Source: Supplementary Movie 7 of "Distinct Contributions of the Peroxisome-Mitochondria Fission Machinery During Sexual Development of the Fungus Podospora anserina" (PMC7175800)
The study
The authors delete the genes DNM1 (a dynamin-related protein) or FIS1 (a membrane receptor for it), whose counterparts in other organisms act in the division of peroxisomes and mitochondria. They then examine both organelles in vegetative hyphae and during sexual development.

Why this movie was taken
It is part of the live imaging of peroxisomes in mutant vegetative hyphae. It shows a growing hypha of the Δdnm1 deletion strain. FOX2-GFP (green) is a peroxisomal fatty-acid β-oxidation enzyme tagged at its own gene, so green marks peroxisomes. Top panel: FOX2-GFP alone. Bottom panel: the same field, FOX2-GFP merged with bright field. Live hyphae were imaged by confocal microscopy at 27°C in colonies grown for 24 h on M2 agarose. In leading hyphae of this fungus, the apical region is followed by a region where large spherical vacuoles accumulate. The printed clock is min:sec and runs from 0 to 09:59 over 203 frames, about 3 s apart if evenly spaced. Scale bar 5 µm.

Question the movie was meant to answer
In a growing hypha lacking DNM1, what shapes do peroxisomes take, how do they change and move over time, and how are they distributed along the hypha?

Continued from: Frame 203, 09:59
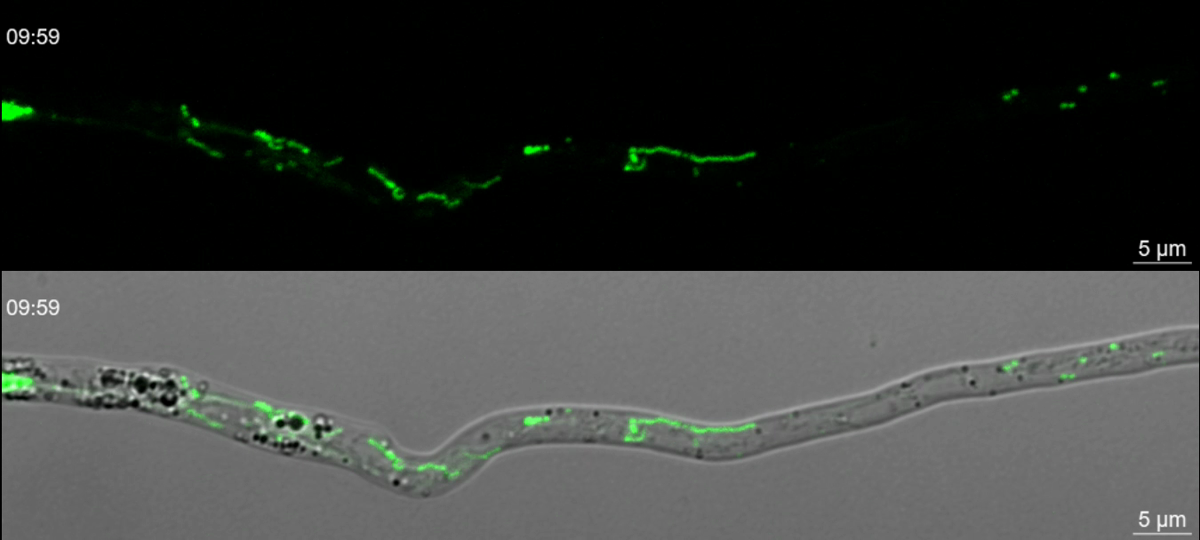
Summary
A growing hypha must keep supplying peroxisomes to the cytoplasm it adds at its tip. In other organisms, dynamin-related proteins cut elongated peroxisomes into smaller units, and cytoskeletal motors spread them. Here, without DNM1, peroxisomes are threads, beaded rows and dense clumps, mostly behind and around the bend, with a few small ones near the tip (0000). They remain mobile: most runs average 0.5–1 µm/s and some cover 6 µm or more between frames, about 2 µm/s (02:19–02:22, 09:32–09:35). They start, stop and reverse, suggesting motors, probably on microtubules. The tip extends about 5 µm by 02:58 and its apical cluster keeps pace. Forward tubules probe the empty stretch and withdraw; one long peroxisome leaves the dense mass at 03:00–03:06 but is drawn back by 05:17. Bridges across the bend form and part repeatedly (parting near 00:20, 02:01–02:10, 04:21, 06:28, 07:10, 08:00), probably through sliding contacts, though tension-driven breakage is possible. Small subapical peroxisomes spread out (06:28), yet a stretch of about 15–35 µm holds only faint puncta to 09:59. Motion therefore persists while distribution stays uneven, probably because the large organelles shuttle locally.

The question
The movie answers this largely by description. Shapes are clear: long threads, smooth or beaded tubules, hooks, loops and clumps, with small rods and puncta near the tip (0000, 02:58, 04:56, 08:24). Changes and movement are also clear: tubules extend, withdraw, fold and bead within seconds, and whole rods move both ways (02:43–02:55, 05:11–05:17, 09:20–09:26). Distribution is uneven: dense behind and around the bend, nearly absent from the middle stretch, sparse toward the tip (0000, 09:59). The study's wild-type movie (Movie 3, one 2-min sequence at lower magnification) shows mostly short peroxisomes along the whole hypha. Measured alike, its longest peroxisome-free stretch is 6–13 µm against 18–35 µm here, and objects over 4 µm make up two to four times less of the total peroxisome length. This fits a DNM1 defect, but with one hypha each and different imaging it is not proof. In published wild-type hyphae at 37°C, runs average 2.9 µm/s [PMC12427119]; frames 3 s apart at 27°C cannot show whether the mutant is slower. The apex cannot be followed after about 03:00. Whether long lines are single organelles, and whether gaps are scission, is unresolved.

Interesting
1. Beading reverses within seconds (00:56–01:23, 01:43–01:49), and swellings come and go (07:36–07:45). Lumen and membrane may flow between uncut constrictions. Confidence is moderate, since separate peroxisomes could align. Bleach or photoconvert one bead and follow matrix and membrane markers into its neighbours.

2. Peroxisomes touch and part without lasting connection (00:17–00:23, 02:25–02:31, 05:17–05:56). They may bundle on shared microtubules without fusing. I am fairly confident that contacts are transient, less so about fusion. Photoconvert one partner and test for mixing; label microtubules and early endosomes, then depolymerize microtubules.

3. Small peroxisomes persist near the tip, while most bulk stays behind. Between runs, the small ones and the faint puncta creep forward at about 0.01–0.03 µm/s, up to roughly the tip's own 0.03 µm/s, so bulk advance of cytoplasm may carry them. Another scission route, tension or new formation could supply them. The pattern is clear, the causes are guesses. Delete the VPS1 homologue too, and track new peroxisomes with pulse-chase labelling.

4. Tubules run along spherical bodies behind the bend (08:15–08:48). Described as vacuoles, these are probably lipid droplets by later dye staining [PMC12427119], so the loops could be sites of fatty-acid supply or just detours. Confidence is low; stain lipid droplets with FOX2-GFP and measure contact time.

